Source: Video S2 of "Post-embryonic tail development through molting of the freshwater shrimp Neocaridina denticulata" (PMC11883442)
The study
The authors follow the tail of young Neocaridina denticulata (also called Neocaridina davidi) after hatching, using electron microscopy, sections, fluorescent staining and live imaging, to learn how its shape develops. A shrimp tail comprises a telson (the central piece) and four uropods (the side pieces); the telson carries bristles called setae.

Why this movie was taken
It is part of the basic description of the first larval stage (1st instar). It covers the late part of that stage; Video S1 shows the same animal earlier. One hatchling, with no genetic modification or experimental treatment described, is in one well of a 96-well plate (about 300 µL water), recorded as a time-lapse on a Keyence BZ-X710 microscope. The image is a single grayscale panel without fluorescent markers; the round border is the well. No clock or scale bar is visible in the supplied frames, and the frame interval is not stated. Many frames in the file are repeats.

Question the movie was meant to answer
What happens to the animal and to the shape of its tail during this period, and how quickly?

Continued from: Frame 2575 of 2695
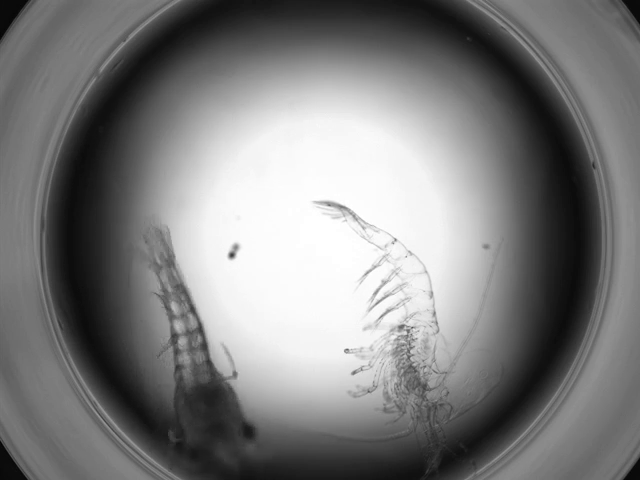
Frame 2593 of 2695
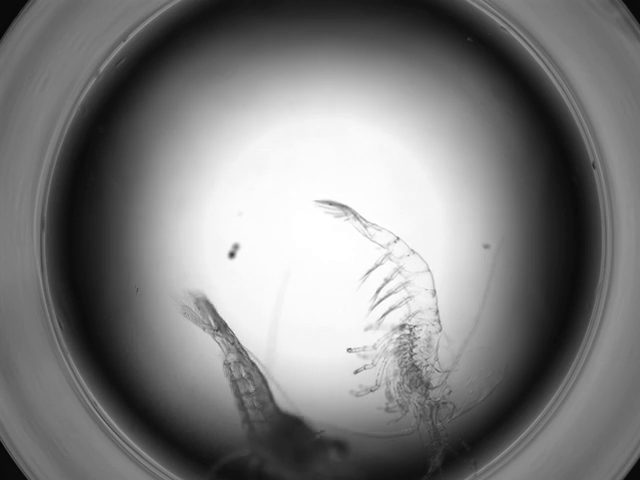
The moulted shrimp continues head-first along the wall, then swings its head toward the shell's front end, and its fan comes into its sharpest view. The forward travel comes first, in two quick advances. Midway, dark, bunched pleopods show across the pleon, so pleopod strokes probably drive the move, perhaps with walking legs. The body then turns and rolls slightly before nearly stopping. The antennae sweep back along the body, and one later swings out toward the shell, perhaps probing. The shell and particle hardly move, so a strong tail flick is unlikely.

As the shrimp advances, the setae-fringed blade on the wall side, already apart from the others, is seen in focus down to its own base behind the narrow sixth segment. A second cleft divides the remaining blades, so at least three pieces are now distinct. A lateral uropod diverging from the telson explains the outer blade best, although the full set is still not countable.

The outer blade then lies closer to the rest, probably through uropod muscles plus the roll. A change this quick and small fits parts moving on joints rather than growth: the shape was gained at the moult, and its pieces now move.

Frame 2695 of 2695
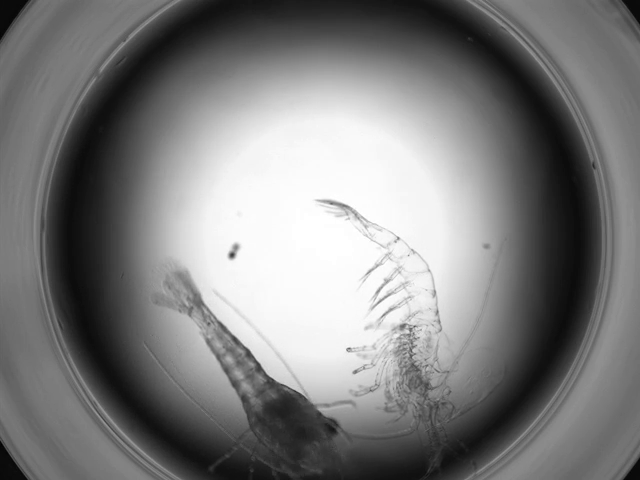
The moulted shrimp settles back-up on its new limbs with its tail fan held open. Early in the interval it rolls out of the tilted pose and backs slightly tailward. The pleopods disappear beneath the pleon, the segments line up and walking legs extend on both sides, one toward the shell, probably as props. The trunk then barely moves while the antennae swing independently toward and away from the pleon, perhaps sampling the surroundings by touch and smell.

With the roll, the fan widens again behind the narrow sixth segment. A wall-side blade, best read as a uropod, stays separated by a cleft from the other overlapping, setae-fringed blades. This supports the earlier closing as posture or viewing angle, though four uropods still cannot be counted.

The shell stays put, apparently uneaten, with the old tail. Overall, the movie supports a tail built out of sight and revealed abruptly at one moult. Without a known frame interval, and with repeated frames, its duration cannot be given.

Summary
A shrimp's hardened cuticle holds its outer form, so the epidermis builds new structures beneath it and a moult reveals them. At frame 1 the hatchling had a single setose, paddle-like telson with no free uropods, but paired darker lobes already showed inside its flanks. Through about frame 1309 it rolled, flexed its pleon and moved its limbs without visible change of outer tail form, although side views hid the telson outline. From about 1480 the thorax arched out of the old cuticle, and the pleopods were already leaving their sleeves before 1651. By 1741 the legs and pleon were sliding out, probably driven by muscle and fluid pressure, and by 1753 the animal was free. It moved along the wall by 1999, when a pale side blade first stood beside its central tail, righted itself by 2005 and returned to its shell by 2101. Free side blades were clear soon after 2101 and again between 2479 and 2695. Their angle changed with posture, with no further reshaping evident. The shell kept the old telson and was apparently not eaten.

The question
The movie answers this well for the order of events and partly for speed. The animal moults: withdrawal is visible from about 1500 to 1746, and animal and empty shell are separate by 1753. The outer tail changes in one step, from a single telson (frame 1, later retained by the shell) to a fan with at least one free uropod (1831–1921, 2116, 2501–2566, 2581). The transformation itself is not seen, because the new tail was blurred or hidden just after release, and overlap prevents counting four uropods. The tail was probably not built in that step: lobes lay under the cuticle beforehand, and the companion plot of telson landmarks narrows gradually, then lengthens in its last frames. Arching to release took roughly 270 of 2695 frames, and the final release fell within about five. Frame numbers give only order and relative speed, because the interval is unknown and frames repeat.

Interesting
1. Paired lobes flank the telson base from frame 1, set off by bright slits (46–416), and mostly absent from the earlier companion video until near its end. They are probably uropod primordia, formed well before release. Confidence is moderate, because muscle could contribute and only two recordings are compared. Sections and nuclear or cuticle staining at timed premoult stages would test this.

2. The shell keeps a thin flap, probably the carapace hinged near the head, seen standing off the head by 1651 and hanging open at 1999. Decapods commonly escape through such a gape behind the carapace (PMC6450865). The thorax led, the pleopods slipped from their sleeves at nearly the same time, and the tail came last. Confidence is high for the tail leaving last and moderate for the hinge. Faster dorsal imaging and electron microscopy of shed cuticles would test it.

3. The new animal moves and rights itself soon after release (1999–2005, again by 2076), and its side blade later lies closer and spreads again (2581–2695). Fluid pressure may support soft limbs, and uropod muscles may already work. Confidence is high for mobility and moderate for active fan control, since rolling also changes the view. High-speed imaging from two angles, muscle staining and cuticle stiffness measurements would separate these.

